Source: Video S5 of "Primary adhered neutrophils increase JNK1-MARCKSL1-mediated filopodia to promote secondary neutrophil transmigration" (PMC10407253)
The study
The authors use cultured human umbilical vein endothelial cells (HUVECs), inflamed with TNFα, to study how neutrophils adhere to and cross the endothelium, and what the endothelial surface membrane and signalling do during this process.

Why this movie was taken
It is part of the basic description of the inflamed endothelial surface, without added neutrophils. HUVECs grown as a monolayer on fibronectin and treated with TNFα for 24 h express ICAM-1-GFP and LifeAct-mCherry, and were filmed live by lattice light sheet microscopy at 37°C. This single-panel 3D view shows only the LifeAct channel (magenta), which reports F-actin; companion movies show ICAM-1 alone and both channels together. Z-steps are 0.211 µm. The methods give an interval of about 7.5 s for these recordings. The caption gives a total of 150 s, but the printed clock runs only from 0 to 29 s, so the true time scale is uncertain. Scale bar 5 µm.

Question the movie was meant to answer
How is F-actin arranged at the surface of inflamed endothelial cells, and does this arrangement change over time?

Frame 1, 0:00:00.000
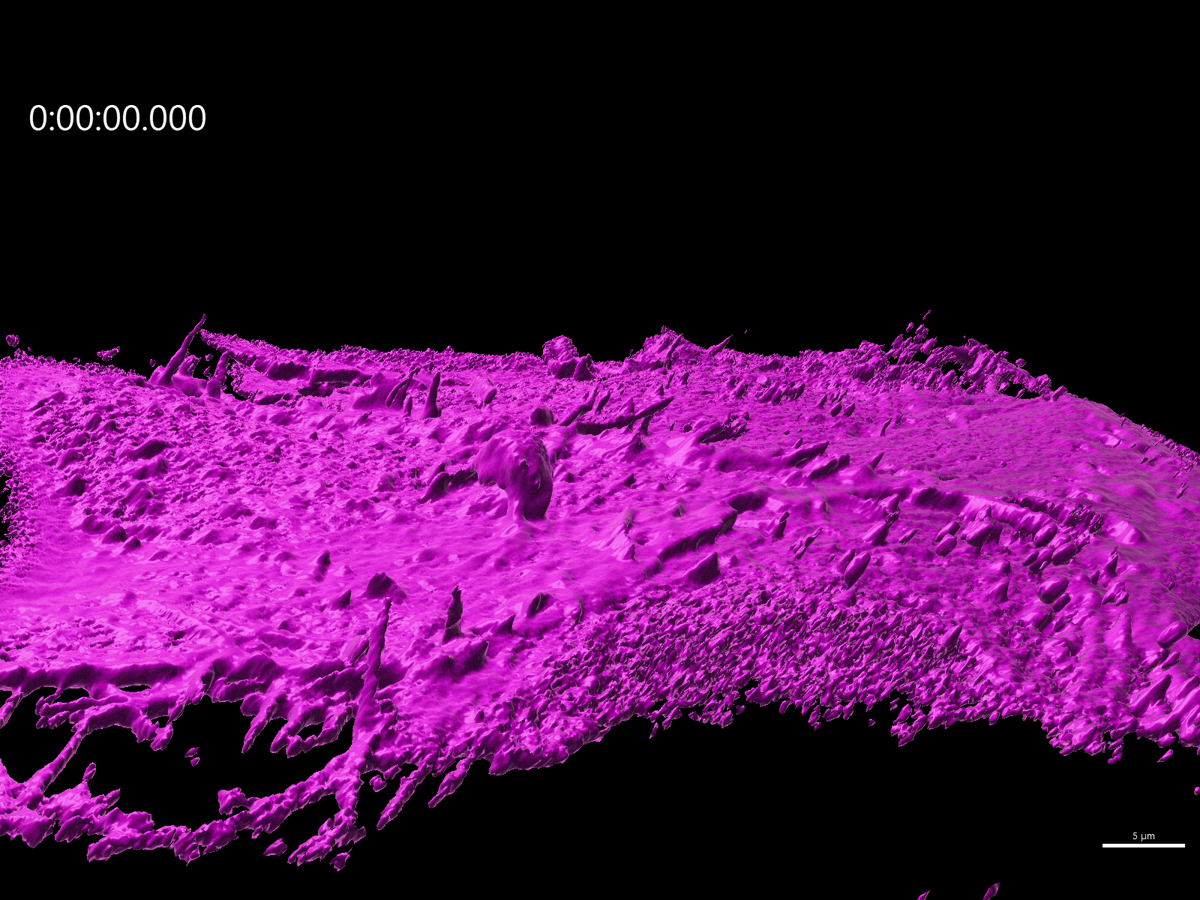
The apical cortex of these TNFα-inflamed endothelial cells is already studded with actin-rich protrusions, although no neutrophil has been added. A thin F-actin meshwork lies under the membrane, and LifeAct reports its filaments. In endothelium generally, Arp2/3 and formins build it into ridges and finger-like projections, myosin II tenses it, and ERM proteins and other adaptors link it to membrane proteins. Those include ICAM-1, which TNFα induces through NF-κB and which leukocyte integrins bind. The movie asks whether this landscape is fixed or is continually rebuilt before a leukocyte arrives.

At this moment the cortex is regionally specialised: smooth stretches lie beside fields of short bumps, with taller pointed projections and elongated ridges among them. Near the middle, a rounded knob several micrometres across stands on a narrower neck; it could be a bleb, a folded ruffle or a thick protrusion. At the near margin, actin strands reach into a gap in the LifeAct surface, toward a separate actin-rich strip, and a long spike rises beside them. The gap is not a hole in the monolayer: in the companion ICAM-1 recording of the same field and time point, membrane covers about 96% of it. The strands are therefore probably actin bundles within or beneath a weakly labelled cell margin, rather than fibres crossing open space. One frame cannot show which structures are turning over.

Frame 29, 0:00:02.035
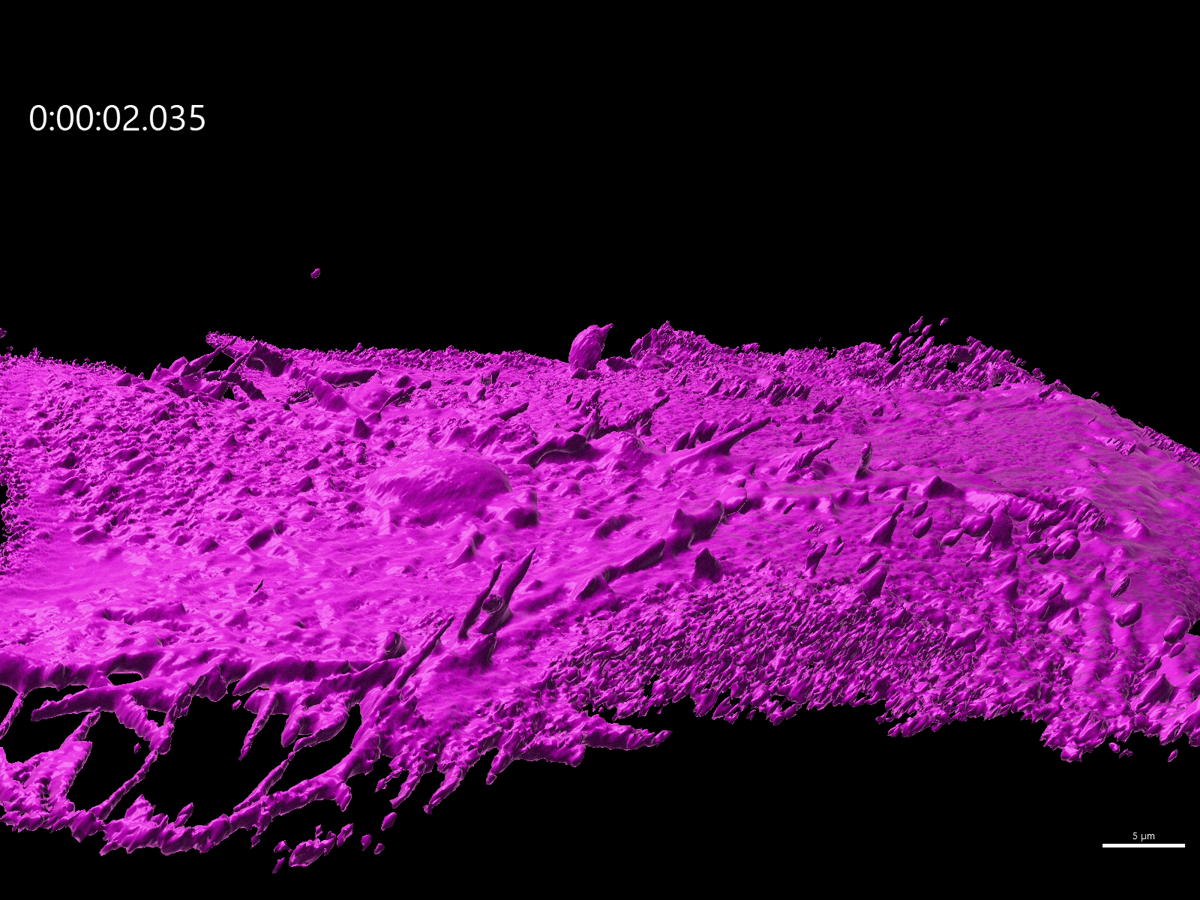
The endothelial cells are remodelling apical actin quickly, with no neutrophil present, while keeping the overall regional layout. The knob on its neck first slumps into a lopsided tent, then a broad, low mound. That favours a folding membrane ruffle over a stable thick protrusion, though a retracting bleb remains possible. In ruffles generally, Arp2/3-driven branching pushes the sheet up; it folds back as assembly slows and cofilin and myosin act.

At the near margin, the long spike leans over while pointed projections beside it lengthen, behaving like free filopodia. Thin strands now cross the gap, and a tall spike at the far edge disappears as a lobe elsewhere along that edge rises. The long diagonal ridge, smooth stretches and bumpy fields keep their places, but the individual bumps cannot be matched between time points, so this fine relief either turns over within a step or lies near the resolution limit.

The surface changes in two steps. A lattice light sheet study with the same z-step gives about 5 s per volume for two-channel recordings (PMC8437435), which also fits the caption's 150 s, so this interval probably lasts about 10 s. Growth of about 2 µm at the paired points then needs about 0.2 µm/s, fast but possible for actin polymerisation.

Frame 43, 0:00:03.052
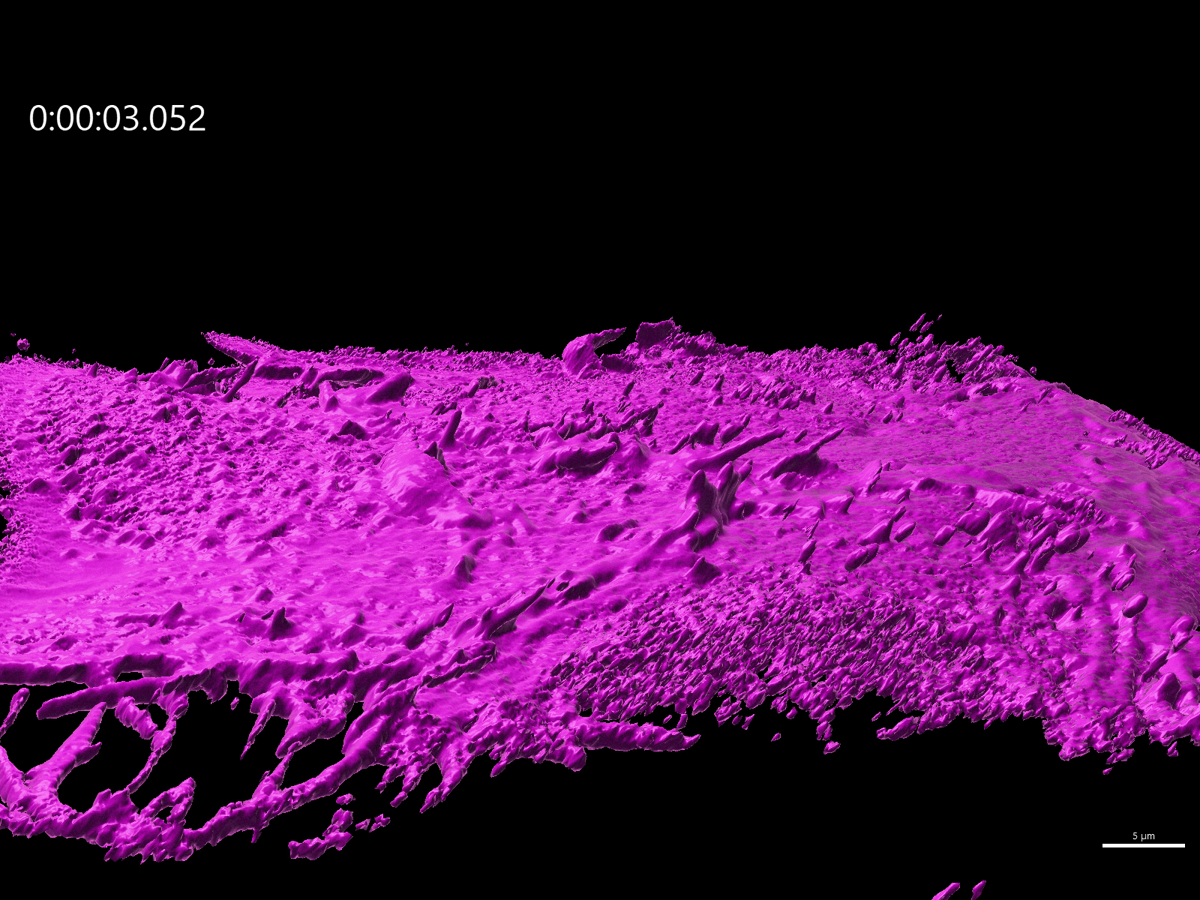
The endothelial cells keep remodelling local protrusions while the broader cortex holds its pattern; all of this change falls in a single recorded step, probably about 5 s. The central mound shrinks to a small, low cone, continuing its collapse. This fits a ruffle being resorbed, probably as cofilin disassembles its filaments and the actin returns to the pool, although a retracting bleb is still possible.

Meanwhile, the diagonal ridge throws up a cluster of tall, pointed folds at its far end. A rise of about 4 µm is too fast for new polymerisation alone, so an existing fold probably tipped upright as well. The ridge's line persists, but its crest is active. If it is a junction, protrusions may be arising there.

The paired spikes near the near margin drop to low, slanted remnants, so they have bent over or retracted. The far lobe also lies down and gains an arm, while the strands across the gap rearrange but persist, consistent with anchorage at both ends.

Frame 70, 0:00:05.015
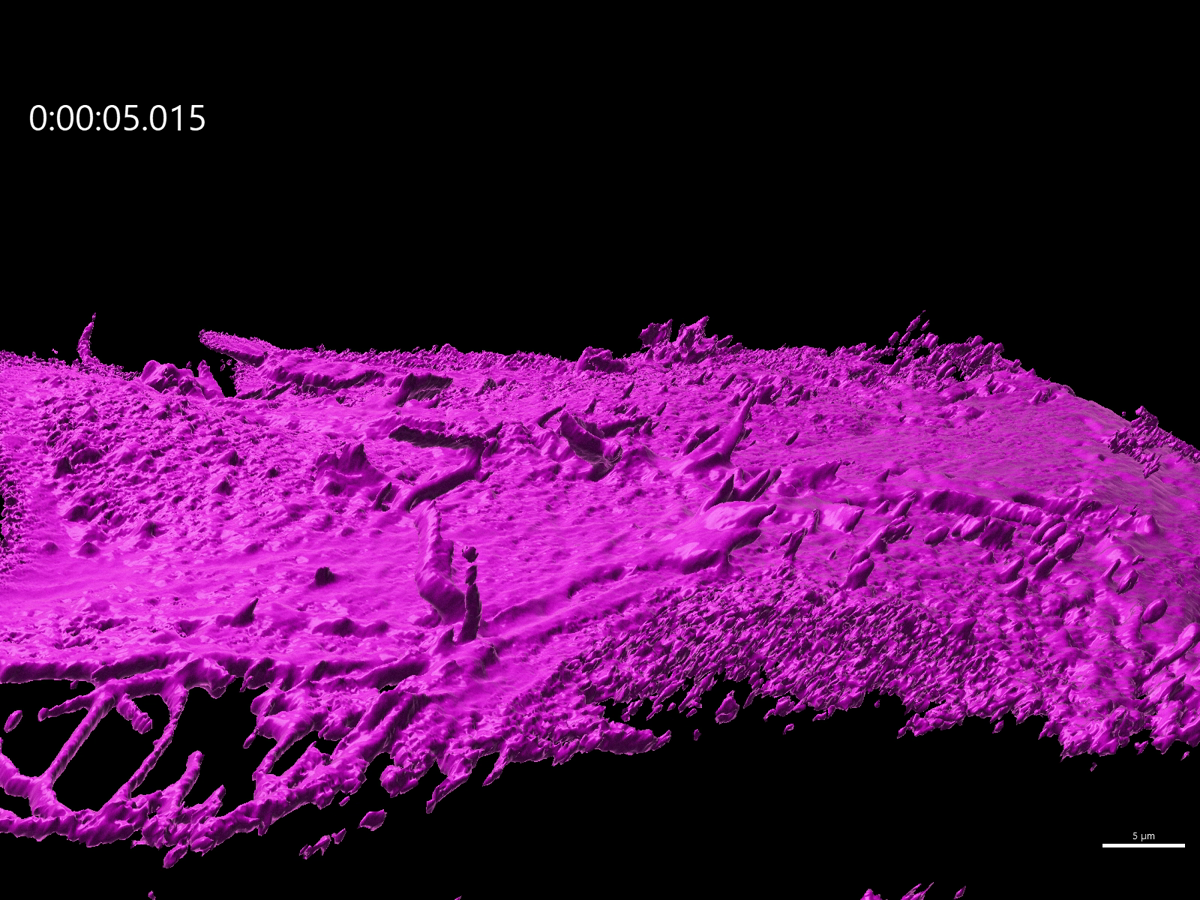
The endothelial cells swing and refold tall actin-rich sheets over a comparatively steady layout, in two recorded steps. In the first, a pointed fin about 7 µm tall stands up at the near end of the diagonal ridge, while the elongated folds that lay along that stretch disappear. At about 5 s per step, this far outpaces typical filopodial polymerisation, so an existing fold probably tipped upright.

The collapsed mound was not simply being resorbed: a long, thin spike rises from about the same site, suggesting that its actin was reshaped or assembly resumed. In the second step the spike gives way to a bent, hooked fold lying low, the fin separates into a curled sheet and a thin, beaded process, and the ridge's far cluster flattens. Membrane tension, myosin pull and buckling are plausible drivers.

The two longer strands across the gap straighten and now clearly reach both sides, as would anchored, tensed bundles, and the bumpy fields keep their places.

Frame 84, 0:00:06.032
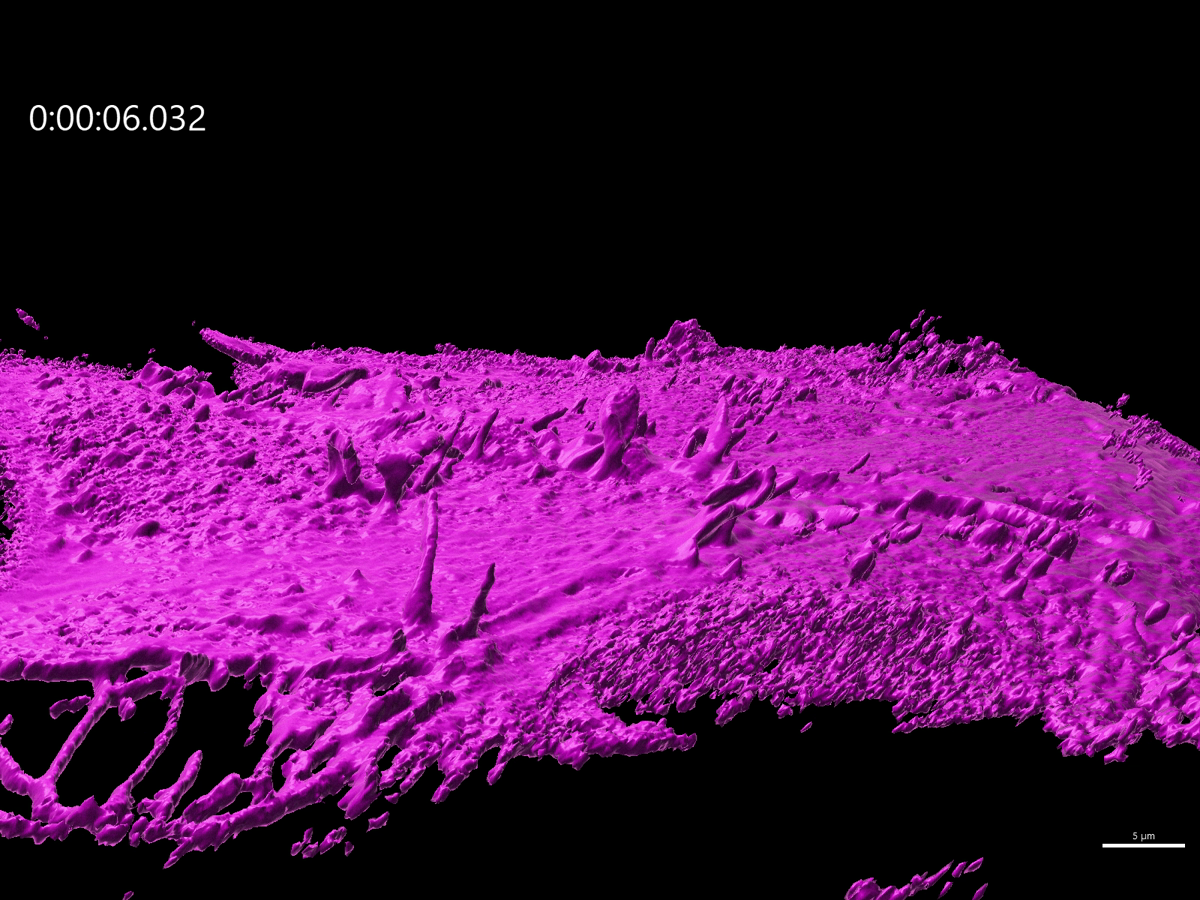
The endothelial cells refold their apical sheets again in a single recorded step, mostly from lying flat to standing up. The curled sheet by the diagonal ridge narrows into a slender, straight spike of roughly the same length. This looks more like a sheet furling, or its filaments gathering into a bundle, than a filopodium growing from its tip. Bundlers such as fascin or α-actinin could stabilise it, but the movie does not show them. The beaded process beside it becomes a continuous, leaning point.

Farther back, the bent, hooked fold breaks up into short, upright flaps and points, and a low fold nearby is replaced by a broad, flattened knob on a narrower base. That knob resembles the one at the start, which strengthens the folded-ruffle reading over a bleb. Where the ridge had a smooth swelling, sharp folds now stand.

The strands across the gap hold their positions and the bumpy fields keep their places, while the free-standing protrusions make the largest changes.

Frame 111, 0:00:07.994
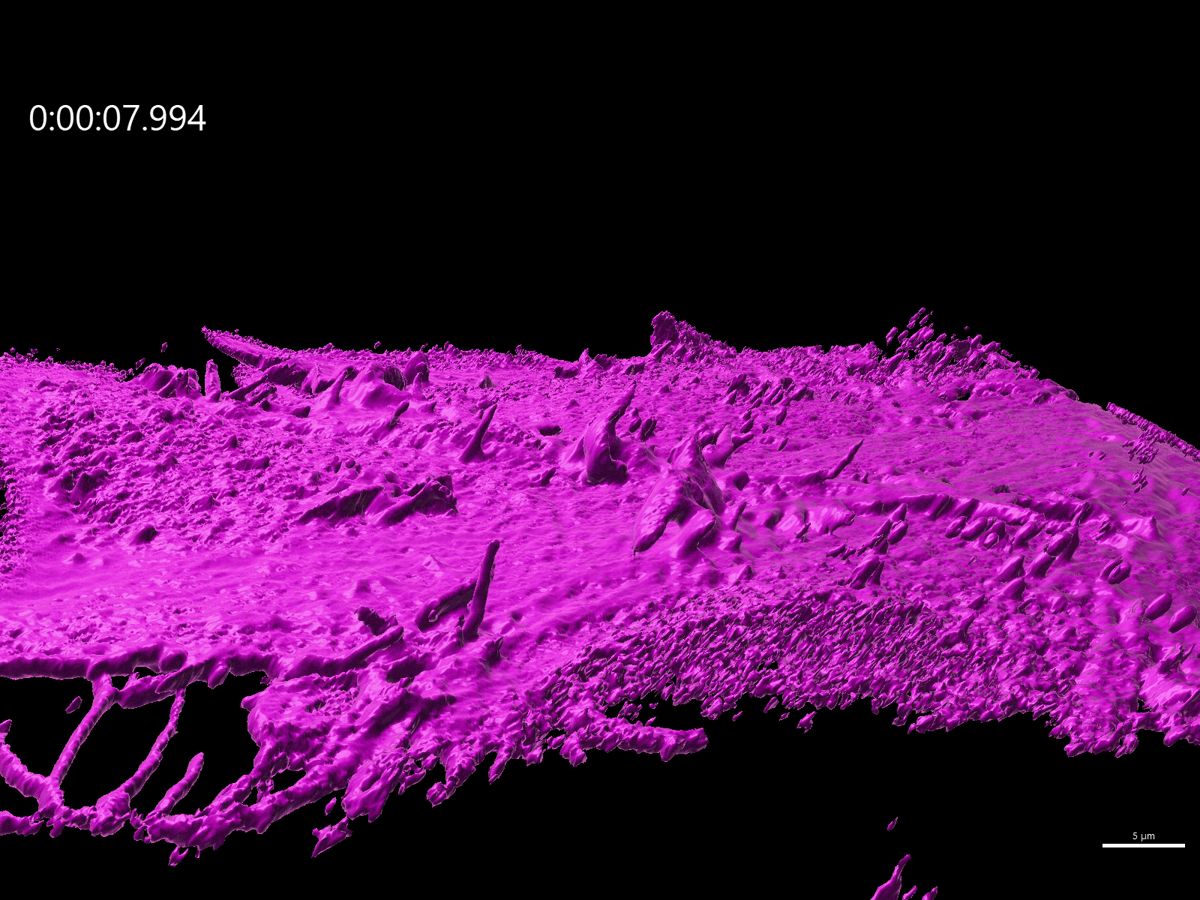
The endothelial cells refold their free-standing protrusions again in one recorded step, with some falling as others rise. The slender spike by the diagonal ridge is gone after a single time point, and a low, looped fold lies near its base. This supports a temporarily furled sheet and weakens my suggestion of a stabilised bundle, although retraction beside a new fold is possible. The leaning point next to it becomes a thicker, straighter rod, roughly 1-1.5 µm longer. At about 5 s per step, that needs 0.2-0.3 µm/s, which fast polymerisation could achieve, as could tilting upright.

Farther back, upright flaps give way to low, crumpled folds, and the broad knob becomes a tapered peak, again more ruffle-like than bleb-like. Folds along the ridge are replaced by a broad, tented sheet, so protrusive activity recurs there.

Two strands still cross the gap, while denser actin fills part of its border, perhaps through local assembly or strands merging. The bumpy fields keep their places.

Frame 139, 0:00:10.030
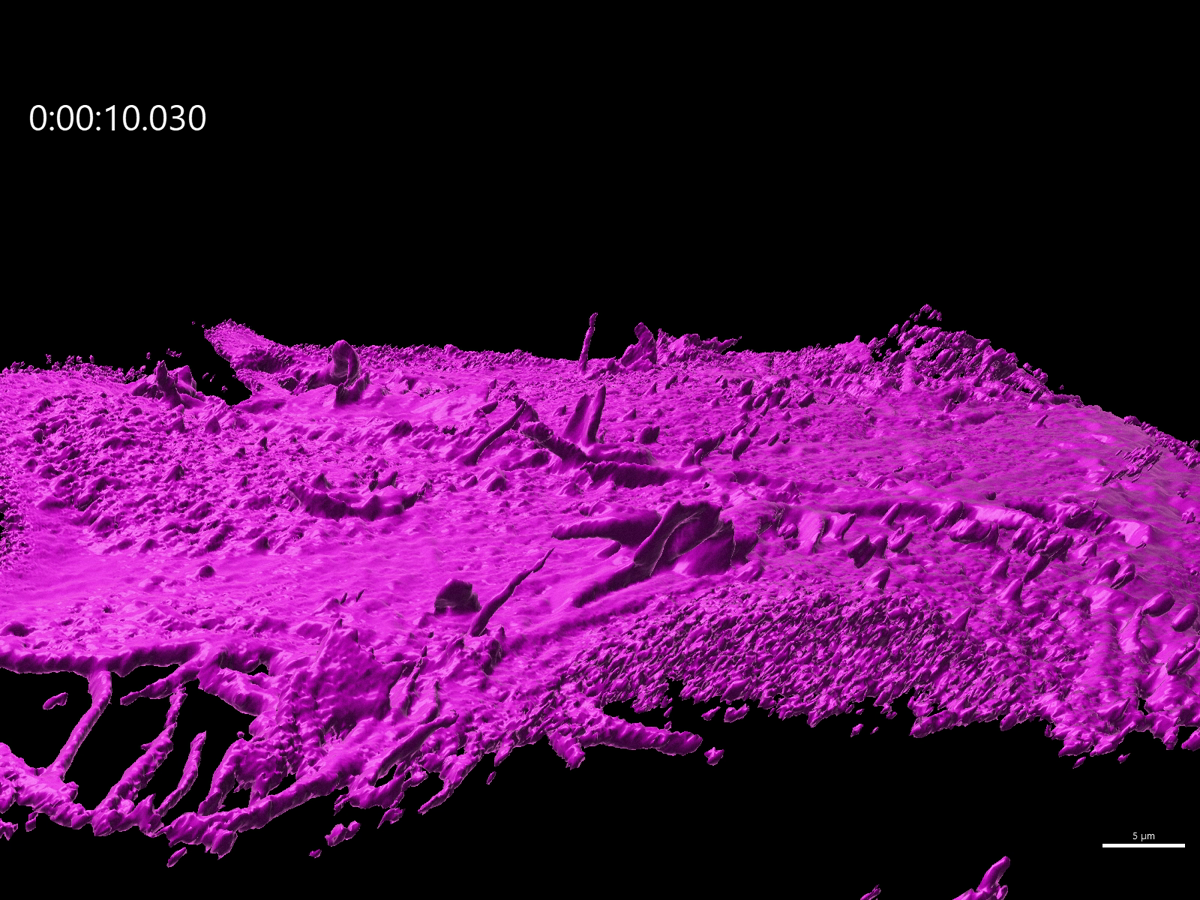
The endothelial cells fold, arch and flatten their actin-rich sheets through three recorded steps, probably about 15 s, without abandoning the sites that produce them. The diagonal ridge's tented sheet splits into upright flaps, then a rounded flap beside an arched fold, and finally a broad, folded sheet with long arms lying across the smooth cortex. Repeated protrusion here suggests a local actin-assembly zone. In TNFα-treated HUVECs, membrane protrusions at junctions need Rac1 and Arp3 for their normal dynamics (PMC8437435), but this movie reports neither protein nor the junction.

Farther back, the tapered peak gives way to spikes, then a jagged sheet, then low folds with paired points. The rod nearer the margin thins and bends, but a process persists at its base, so some spikes outlast the briefly furled sheets.

At the far edge, a small point lengthens progressively into a thin spike more than 3 µm tall, by about 1 µm per step, the clearest candidate yet for filopodial polymerisation. Meanwhile, the dense gap border opens into separate strands, while bumpy fields keep their places.

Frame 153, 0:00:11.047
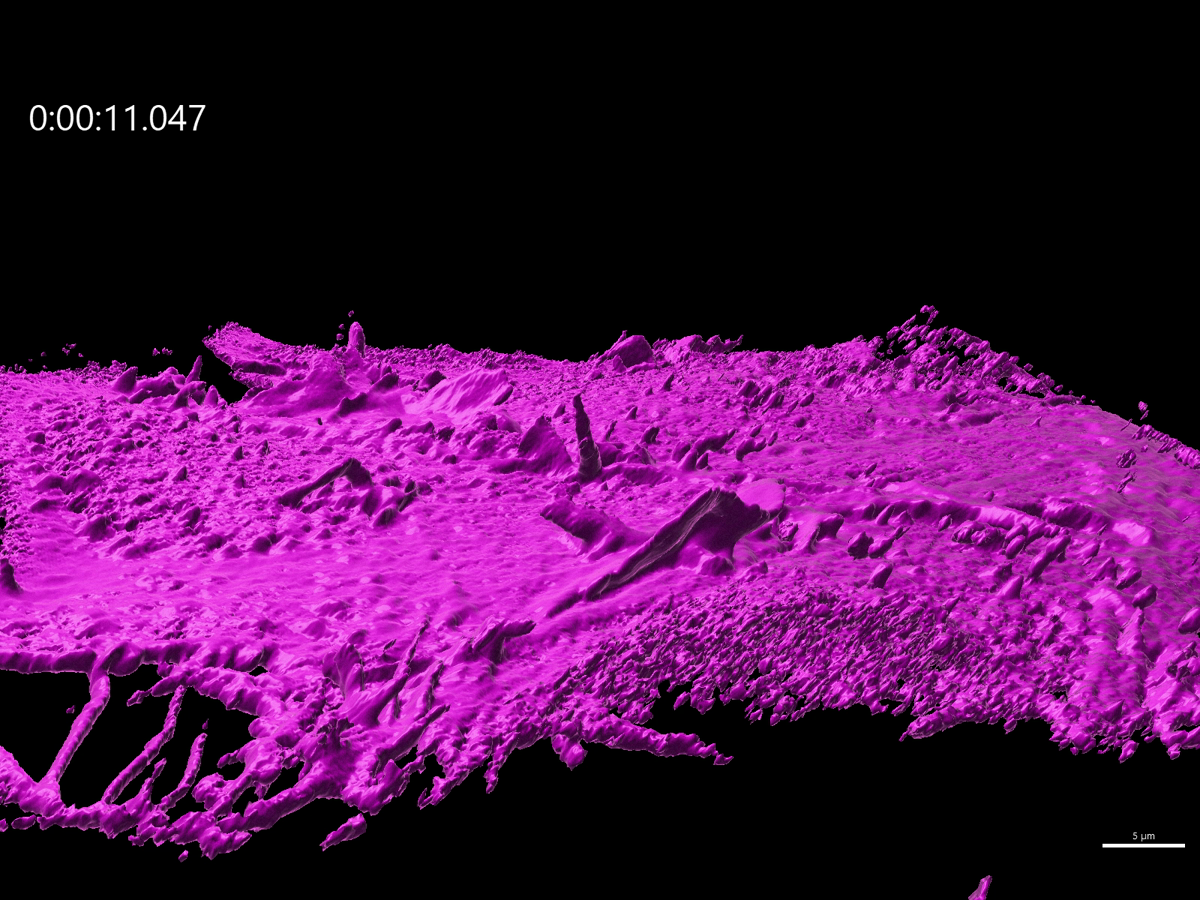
The endothelial cells rearrange most of their free-standing sheets in a single recorded step, while the cortex beneath keeps its regional pattern. On the diagonal ridge, the broad sheet narrows into a long, sloping fold along the ridge, with one low flap left on the smooth cortex. Its arms may have been drawn together, by buckling or myosin pull, rather than dismantled and rebuilt. A smooth, rounded swelling at the ridge's far end could be a small bleb or a rounded fold.

Farther back, the low folds and paired points give way to one tall spike beside a broad flap, so this site also stays active.

The far-edge spike, about 3-4 µm tall, vanishes. At about 5 s per step, that is faster than typical filopodial retraction, so it probably toppled; its earlier growth could still reflect polymerisation. The rod near the margin is also replaced by a low fold, so its persistence was limited.

The gap strands hold position. The bumpy fields keep their extent but not their individual bumps, so among the structures seen so far only the anchored strands and broad ridges are clearly steady.

